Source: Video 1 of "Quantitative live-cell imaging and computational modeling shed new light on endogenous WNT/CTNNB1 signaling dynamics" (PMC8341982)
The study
The authors use CRISPR/Cas9 to tag the endogenous CTNNB1 (beta-catenin) of human HAP1 cells, a near-haploid line, with the green fluorescent protein SGFP2. They follow its level, location and mobility in living cells with and without activation of the WNT pathway, and build a computational model.

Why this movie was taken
It is the vehicle control (BSA, the solvent for WNT3A protein) for time-lapse series in which cells receive WNT3A or the GSK3 inhibitor CHIR99021. Confocal imaging at 37°C, 63x oil objective; the paper's main series used clone 2. Three panels show the same field: left, SGFP2-CTNNB1 (green); middle, SiR-DNA, a live DNA dye marking nuclei (magenta); right, transmission image (gray). One image every 5 min; the printed clock (hh:mm:ss) runs from -00:30:00 to 12:00:00, with vehicle added at 00:00:00. Scale bar 20 µm.

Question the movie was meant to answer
Where is SGFP2-CTNNB1 in cells given only vehicle, and does its level or distribution change over the recording?

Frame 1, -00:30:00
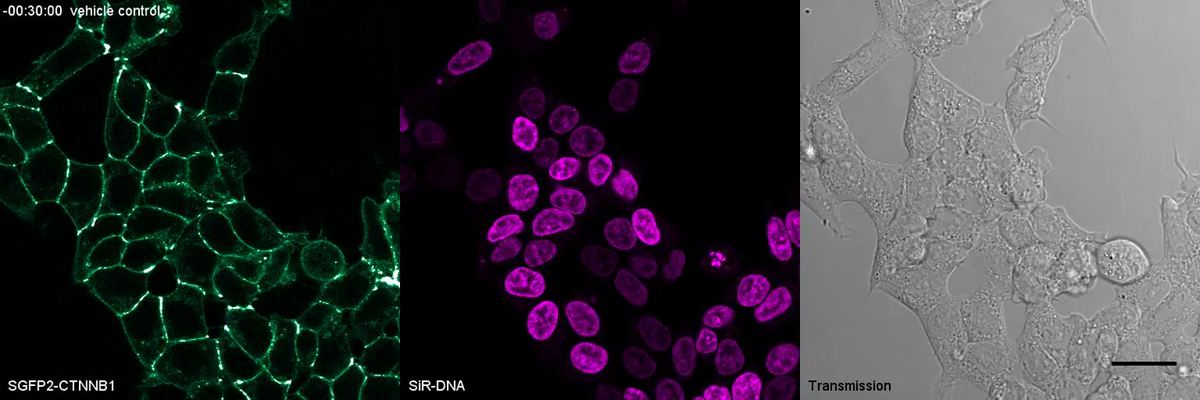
These HAP1 cells, still untreated, are in the WNT-off state, with most visible CTNNB1 serving adhesion. SGFP2-CTNNB1 outlines the cell-cell contacts, brightest in short stretches and where several cells meet, and is much weaker along free edges, as expected if it is held by cadherins, which it links through alpha-catenin to actin. The cytoplasm carries only a faint haze, and the areas occupied by SiR-DNA-stained nuclei look darker still.

From other work, CTNNB1 outside junctions is made continuously but short-lived: AXIN and APC scaffold its phosphorylation by CK1 and GSK3, marking it for ubiquitination and proteasomal breakdown. WNT3A restrains this complex and CHIR99021 blocks GSK3, so CTNNB1 builds up and enters the nucleus to act with TCF/LEF. Because the tag is on the endogenous gene, the signal follows native expression. BSA should leave turnover intact, so this movie tests whether time, imaging or growth alone shifts the protein.

Most nuclei are in interphase, oval with textured chromatin; their unequal SiR-DNA brightness probably reflects focal depth, dye uptake and DNA content. One rounded cell at the colony margin holds small, compact DNA clumps, either condensing mitotic chromosomes or apoptotic fragments; this frame cannot decide.

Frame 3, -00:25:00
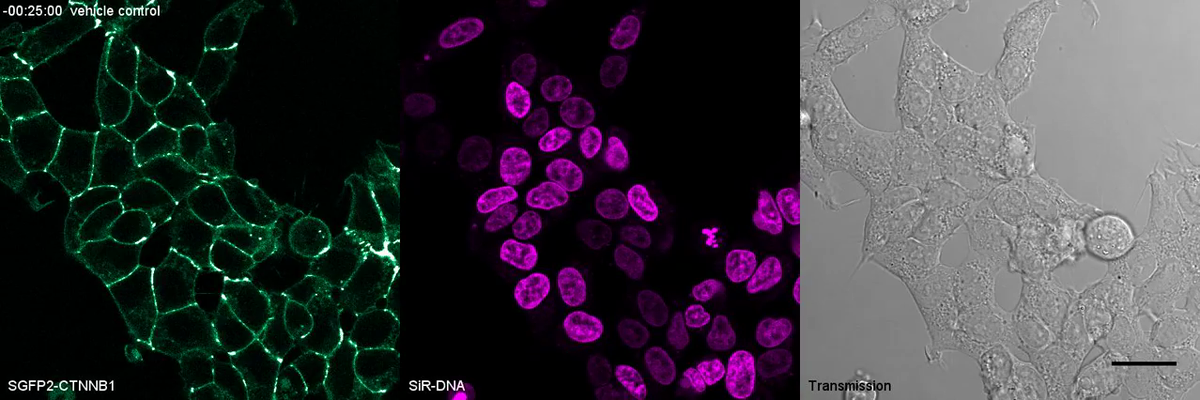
The rounded cell at the colony margin is probably in prometaphase, gathering condensed chromosomes toward a future metaphase plate. In five minutes its scattered SiR-DNA clumps have become a brighter, more joined and slightly elongated cluster with ragged edges, while the cell stays smooth and round. This favours mitosis over the apoptosis left open earlier, since dying cells usually bleb and break their DNA into separate smooth balls. Spindle microtubules capturing kinetochores would produce this gathering, though a small focus shift could also join clumps in one optical section, and no plate has formed yet. The cell keeps a thin SGFP2-CTNNB1 rim, so some CTNNB1 remains at its cortex as it rounds.

Elsewhere, junctions still hold most of the visible SGFP2-CTNNB1, and nuclei remain dark, with no sign of accumulation. The whole field has shifted, so small changes in nuclear outline or brightness, and the cells newly in view, say little about behaviour.

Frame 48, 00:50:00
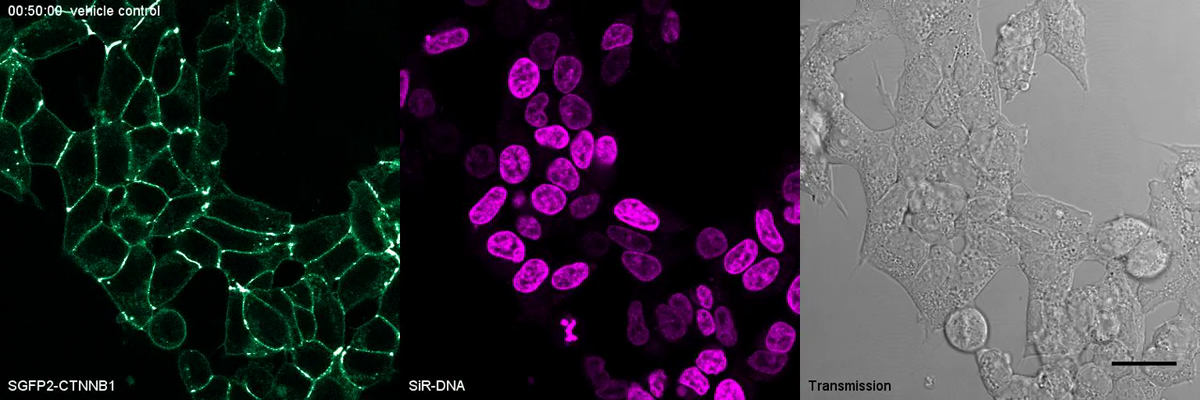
The rounded cell at the colony margin has completed mitosis, ruling out the apoptosis considered at first. Its chromosomes and thin SGFP2-CTNNB1 rim left the optical section by 00:10, probably because the cell rose above the focal plane, so anaphase itself was not seen. Transmission still shows a single sphere at 00:25, but two daughters at 00:35; by 00:50 they look broader, probably starting to respread.

A second cell, at the opposite margin, has entered mitosis. Its nucleus looked like interphase at 00:10, held separate condensed chromosomes in a nuclear-shaped area at 00:25, and formed a compact, irregular cluster by 00:35. Nuclear envelope breakdown probably fell between the last two. It has rounded up, keeping a faint SGFP2-CTNNB1 rim, and remains in prometaphase or early metaphase.

Fifty minutes after vehicle, CTNNB1 remains mainly junctional and interphase nuclei stay dark, so turnover appears undisturbed so far. Neighbours shift and stretch while keeping their contacts, consistent with continual junction remodelling.

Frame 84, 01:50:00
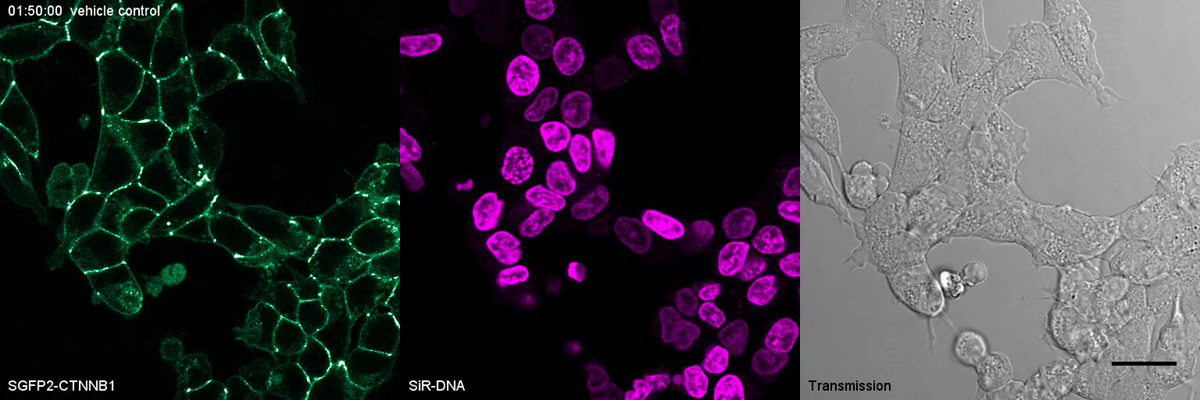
One margin cell divides, its neighbour dies, and a third cell seems to fail in mitosis. The dividing cell reaches anaphase by 01:00, its chromosome sets well apart and its body pinching in two, and its daughters are separate spheres by 01:05, joined by a thin strand, either a midbody bridge or a retraction fibre. One daughter stays outside. The other sits against the colony edge and leaves the section by 01:35; a haze of brighter SGFP2-CTNNB1, with a small DNA patch by 01:50, then lies inside the adjoining margin cell's outline, so this daughter probably overlaps that cell or is being enclosed.

The neighbour probably undergoes apoptosis: its nucleus is indented by 01:10, its DNA is in fragments by 01:15, the cell breaks into refractile blebs by 01:20, and a dense crescent-shaped mass remains by 01:40. SGFP2-CTNNB1 fills these blebs diffusely, suggesting loss of junctional anchoring rather than WNT activation; caspases cleave CTNNB1 in other dying cells [PMC2657781]. Surrounding cells keep their contacts.

At the left margin, a cell condenses its chromosomes by 01:35 and scatters them without a nuclear outline by 01:40, still joined to its neighbours at 01:45. Five minutes later it is a detached body with several lobes, diffuse SGFP2-CTNNB1 and two small DNA pieces. No plate was seen, so death in mitosis is likelier than cleavage. The nucleus beside it now shows condensed chromosomes, indicating prophase. Interphase nuclei remain dark for CTNNB1.

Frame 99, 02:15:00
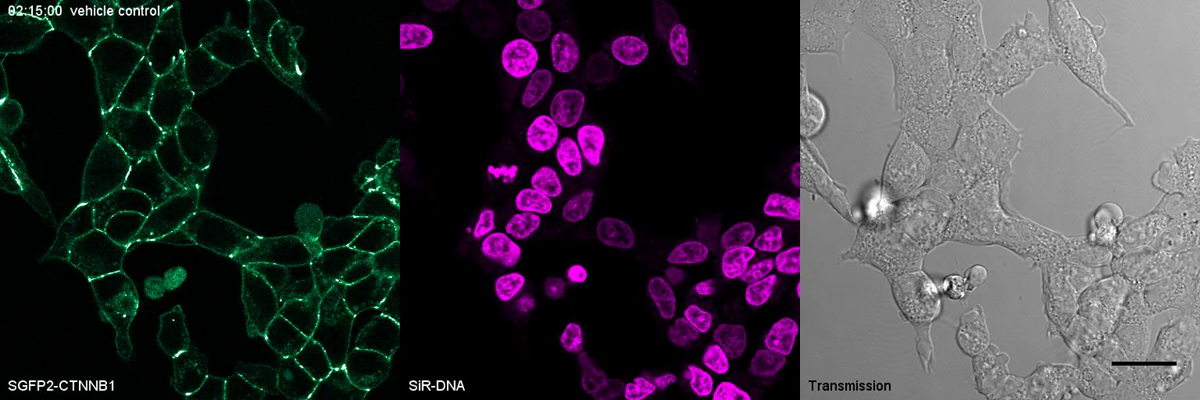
The second mitotic cell at the colony's left side goes from prophase to an almost complete metaphase plate in about 25 minutes. Its chromosomes still fill a nuclear outline at 01:55, then lie in a loose arc by 02:00, so the nuclear envelope probably broke down between these times. They gather by 02:05 and form a narrow, slightly ragged band by 02:15, as expected when spindle microtubules align kinetochores. SGFP2-CTNNB1 still marks the contacts around it, so it has not detached from its neighbours.

The lobed cell that had condensed its chromosomes is dying: it becomes refractile by 01:55 and stays so, and its DNA leaves the section without forming a plate, which favours death during mitosis over a completed division. On the bridge between colony regions, another cell's nucleus becomes irregular by 02:10 and disappears by 02:15. A blebbing body with diffuse SGFP2-CTNNB1 now lies nearby, probably the same cell retracting in early apoptosis. The earlier dead cell's DNA has condensed into a smooth ball.

Of the recent daughters, the outer one now has a small interphase-like nucleus; the other still shows only as a compact nucleus ringed by brighter SGFP2-CTNNB1 within the margin cell. CTNNB1 remains mainly junctional in living cells, with interphase nuclei dark.

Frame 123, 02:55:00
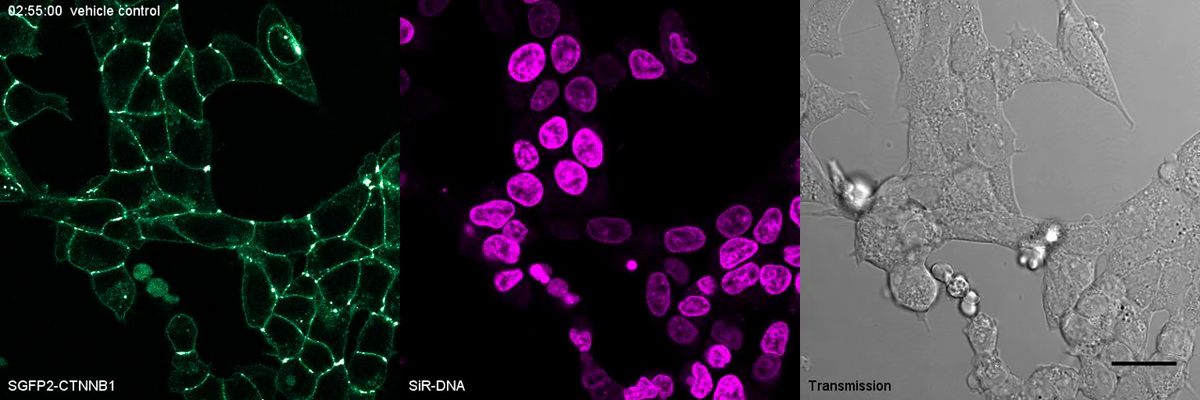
The mitotic cell at the colony's left side divides and leaves mitosis, taking about half an hour from plate to interphase-like nucleus. Its plate persists at 02:20, and by 02:25 the chromosomes have parted into two ragged arcs, as in anaphase. By 02:30 two compact chromosome sets lie in two bodies joined by a narrow waist, and by 02:35 only a thin bridge connects them. The upper daughter's chromatin swells and loosens into a small nucleus by 02:55, consistent with decondensation and nuclear envelope reassembly, while it keeps SGFP2-CTNNB1 contacts with its neighbours. The lower daughter rounds up and its DNA leaves the section by 02:40, probably because it rises above its neighbours.

The cell on the bridge is dying by apoptosis: it blebs, its DNA collapses into dense caps and then small balls, and its diffuse SGFP2-CTNNB1 fades from the section by 02:40. The bridge's contacts persist, so its loss leaves local adhesion intact.

In the upper-right cell, SGFP2-CTNNB1 traces an internal ring around an indented, bright nucleus, beside a dimmer second nucleus. This suggests an overlapping or engulfed neighbour, with cadherin contacts between them, rather than nuclear accumulation. Other interphase nuclei stay dark, so CTNNB1 still shows no stabilisation.

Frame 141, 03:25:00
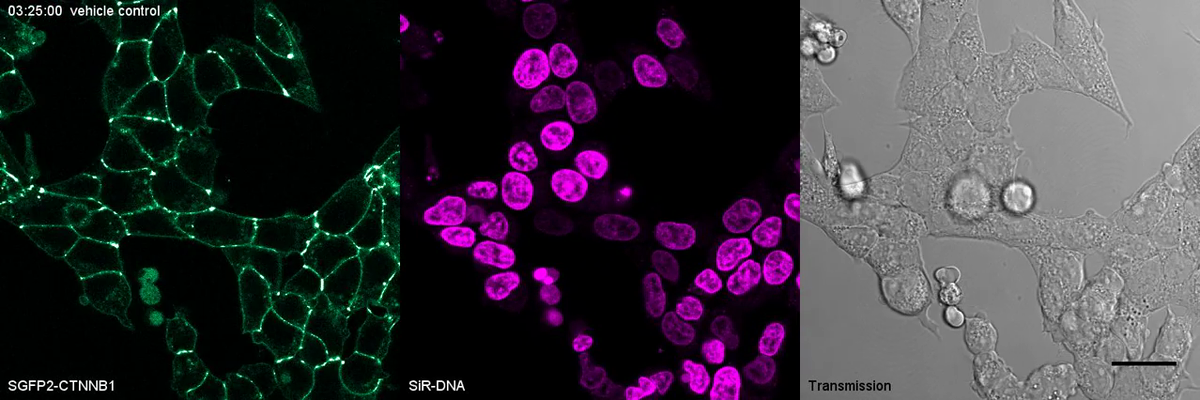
The colony rearranges in height as well as sideways: at its left margin, the domed cell cluster flattens and two small nuclei enter the optical section at 03:00. The upper one lies where the second daughter of the recent division had rounded up, so it is probably that daughter respreading about half an hour after cleavage. The lower one lies where an interphase nucleus had left the section around 02:40, so it is more likely an older cell settling. From 03:15 a small SGFP2-CTNNB1 ring appears between these cells around blurred DNA, as expected if a rounded cell overlaps its neighbours.

Beside the bridge, a cell rounds up above an interphase nucleus, with its own DNA outside the section, so mitosis and death both remain possible. The apoptotic remnant on the bridge compacts from blebs into a refractile sphere with a small DNA spot and shifts across it, probably passively. Another blebbing, SGFP2-CTNNB1-filled body appears at the upper-left edge by 03:20.

In the upper-right cell, the internal SGFP2-CTNNB1 ring persists around the bright nucleus, which becomes oval, while the dim nucleus lies clearly outside it. The ring is therefore probably the border of a second cell, lying over or within the first. Interphase nuclei stay dark, so vehicle still causes no visible CTNNB1 accumulation.

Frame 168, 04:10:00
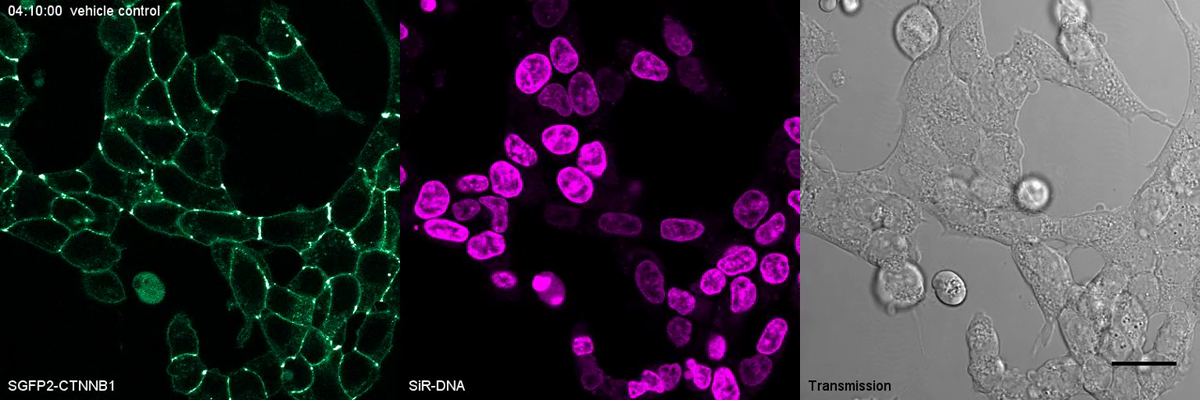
The cell that rounded up beside the bridge was in mitosis, which settles the earlier uncertainty. It is still a single sphere at 03:40, elongates by 03:45, forms two adjoining daughters by 03:55, and these flatten almost completely by 04:10. Its chromosomes stayed above the section, so anaphase was not seen.

A cell at the lower-left margin is probably entering mitosis. Its chromatin looks more granular by 04:00, then the cell becomes a dome and only a small patch of DNA remains in the section. Two more cells round up in the upper colony, their fate still unclear.

The detached apoptotic cell draws its chain of blebs into one smooth body, keeping two dense DNA masses and diffuse SGFP2-CTNNB1, so its membrane probably still retains protein. The remnant on the bridge briefly enters focus, showing several DNA balls.

In the left cluster, one nucleus bends around its neighbour, probably squeezed by crowding. CTNNB1 in living cells remains mainly junctional, with interphase nuclei dark four hours after vehicle.

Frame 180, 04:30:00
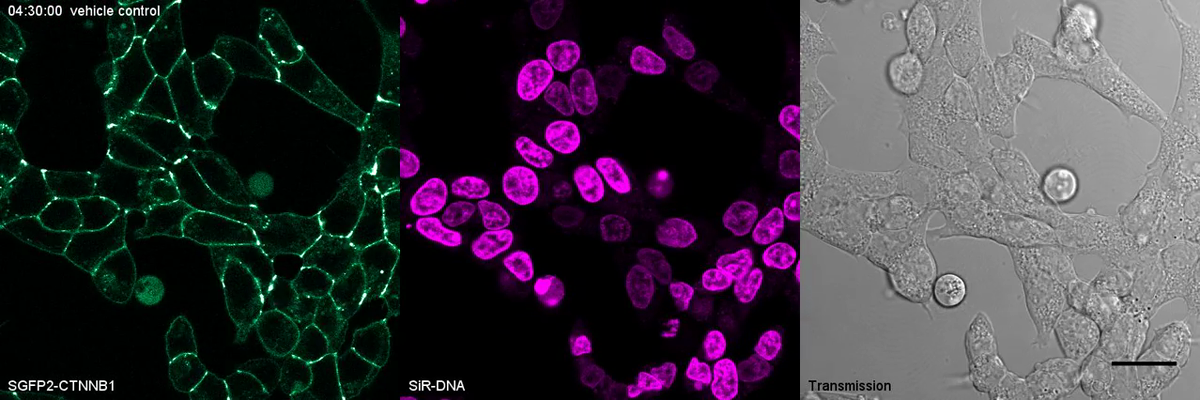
The colony keeps cycling. One of the two cells that rounded in the upper colony was in mitosis: it is a single large sphere until 04:15, two adjoining daughters by 04:20, and these begin to broaden by 04:30, with their chromosomes outside the section. In the lower colony, another nucleus enters mitosis. Its chromatin forms a granular ring by 04:25 and separate condensed pieces by 04:30, so the envelope has probably just broken down. SGFP2-CTNNB1 still outlines this rounded cell, as in earlier divisions.

The lower-left cell was probably not entering mitosis, as I suggested: it flattens and a textured interphase nucleus re-enters the section by 04:15. The bent nucleus nearby becomes less curved, so its shape was reversible, consistent with crowding.

The apoptotic sphere on the bridge drifts toward the open space, showing DNA balls in diffuse SGFP2-CTNNB1. A bridge nucleus shortens and looks more granular, perhaps from released tension or early prophase. CTNNB1 in living cells remains mainly junctional.

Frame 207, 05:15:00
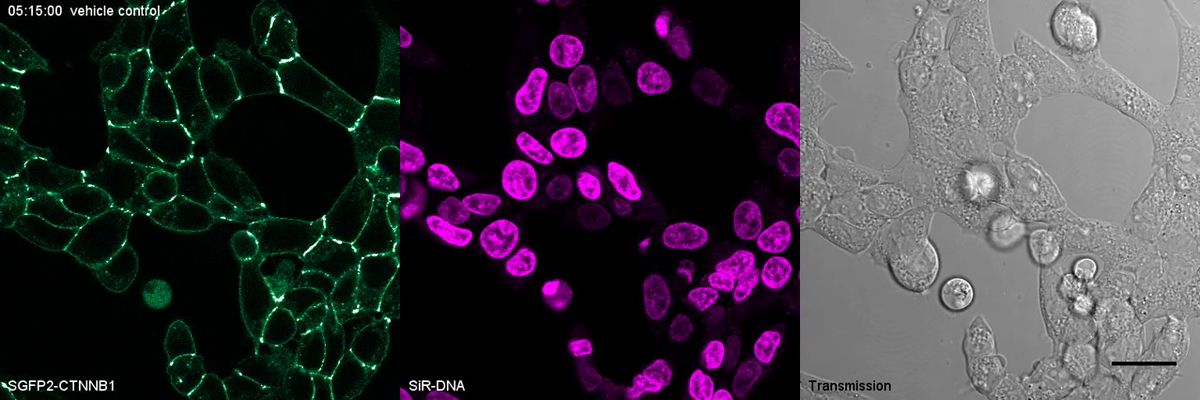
The bridge cell was in early prophase, settling the earlier doubt, and completes division within this interval. Its chromatin becomes more granular by 04:35, its chromosomes lie separate by 04:40, the cell is a sphere with an SGFP2-CTNNB1 rim by 04:45, and only small DNA patches enter the section before two adjoining daughters appear by 05:15. The lower-colony prometaphase cell divides too: its condensed DNA leaves the section, then two round bodies replace one by 05:00, and a small, dim nucleus lies in the area by 05:15. Both take about 35 to 40 minutes from condensed chromosomes to cleavage, much like the earlier divisions.

Just above that pair, a cell dies by apoptosis within about ten minutes. Its nucleus is ordinary at 05:05, its chromatin lines the nuclear rim at 05:10, and a dense cap remains at 05:15, while refractile blebs with diffuse SGFP2-CTNNB1 form. The older apoptotic sphere moves back over the colony rather than into open space. The remaining rounded cell in the upper colony is now a large sphere beside compact, bright DNA, either mitotic or pyknotic.

Some interphase nuclei indent and recover, consistent with passing mechanical pressure from neighbours. CTNNB1 stays mainly junctional despite this turnover, and interphase nuclei remain dark.

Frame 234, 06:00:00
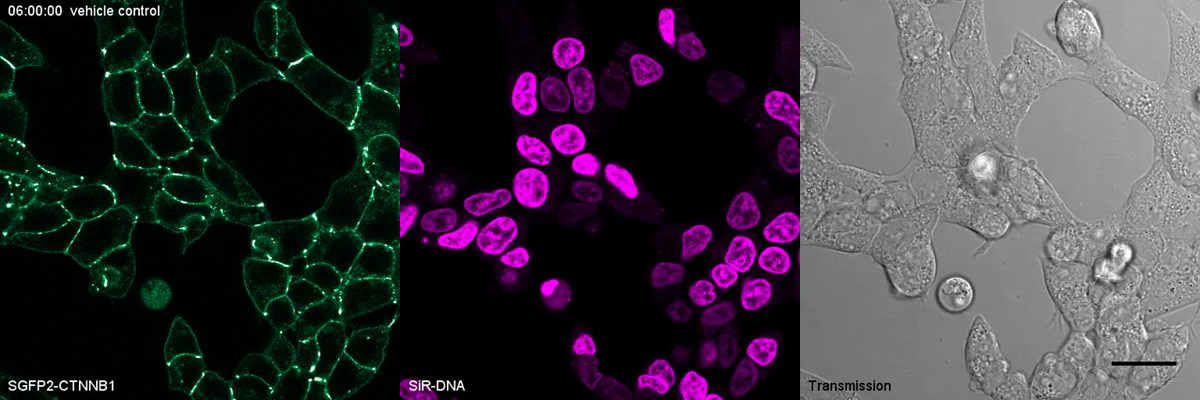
The bridge cell's daughters begin to respread. The two round cells move apart toward opposite ends of the bridge after 05:20, leaving a thinner strip between them; they become lower but are still domed at 06:00, with their nuclei mostly outside the section. From 05:35 a small SGFP2-CTNNB1 ring marks one of them where it lies against the flat cells at that end, so a rounded cell over its neighbours can produce such a ring. Renewed adhesion and cortical relaxation after mitosis probably drive the spreading.

In the upper colony, the compact DNA enlarges into an elongated nucleus beside a second one, while the sphere broadens. This weakens the pyknosis I considered. A straight, beaded SGFP2-CTNNB1 contact separates the two nuclei throughout, in place of the ring that had outlined one of them, so they are probably overlapping neighbours meeting side by side; no division was seen.

The newer dying cell in the lower colony leaves refractile blebs, but its diffuse SGFP2-CTNNB1 fades from the section and a continuous contact network lies below, consistent with extrusion upward. The detached apoptotic sphere barely changes.

At the left, one nucleus shrinks and blurs by 06:00, so its cell may be rising or entering mitosis. Six hours after vehicle, living cells still keep CTNNB1 mainly at junctions, with nuclei dark.

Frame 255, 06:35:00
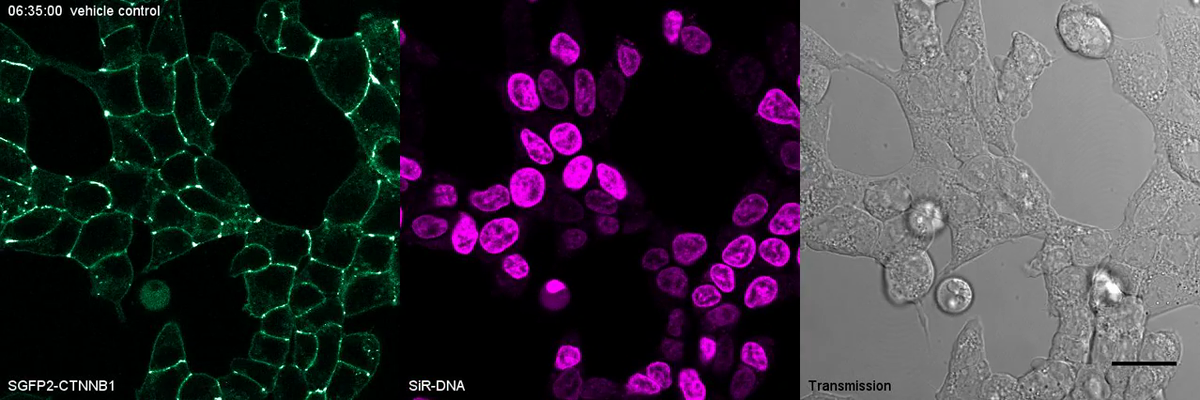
The bridge cell's daughters finish respreading; no new division or death is clearly visible. The domed daughter under the strip flattens and its small nucleus enters the section at 06:10, and its sister's nucleus appears at the other end by 06:15, about an hour after cleavage. The SGFP2-CTNNB1 ring on the sister opens into an ordinary outline as it settles among its neighbours, so that ring marked a rounded cell over flat ones rather than a lasting engulfment.

Cells around the large open space pull back and elongate, while the strip linking the colony regions stays attached through junctional SGFP2-CTNNB1. This probably reflects actomyosin tension carried across cadherin contacts. Above the strip, a compact nucleus swells into a textured oval by 06:35, consistent with interphase and its cell settling. The left nucleus that had blurred returns with visible texture, making mitosis less likely than a change in height. The lower-left margin cell stays domed, with a textured nucleus that does not show mitosis.

The refractile apoptotic sphere travels roughly 25 µm across the colony, probably carried passively. Interphase nuclei remain dark for CTNNB1, so crowding and shape change do not visibly stabilise it.

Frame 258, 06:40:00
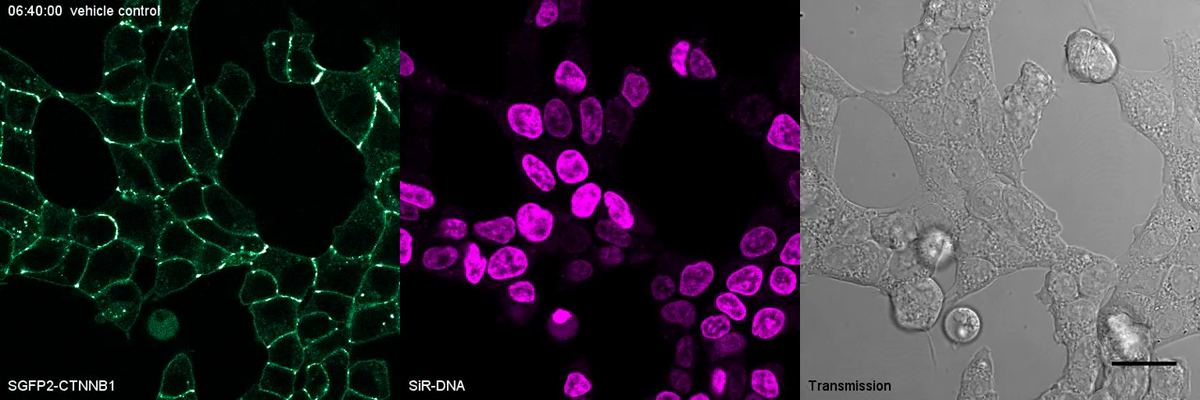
The colony changes little in these five minutes: most of the apparent movement is a common shift of the whole field of about 9 µm, and neighbours keep their arrangement. The apoptotic sphere shifts by about the same amount, so it stays in place relative to the cells, still with one dense DNA cap in diffuse SGFP2-CTNNB1.

The small real changes are in the nuclei. In the left cluster, a large round nucleus gains a notch, its bent neighbour becomes wedge-shaped, and a bright nucleus below narrows and turns irregular. All keep interphase texture, without separate condensed chromosomes, so local squeezing by neighbours or cytoskeletal tension is more likely than mitotic entry. At the edge of the large open space, the dim nucleus of a spread cell turns coarser and more granular, which could be early prophase. A slight change of optical section could contribute to all of these.

The rounded margin cell below becomes less spherical and keeps a textured nucleus, further weakening mitosis there. Interphase nuclei remain dark for CTNNB1 and contacts stay bright, so nuclear deformation brings no visible redistribution.

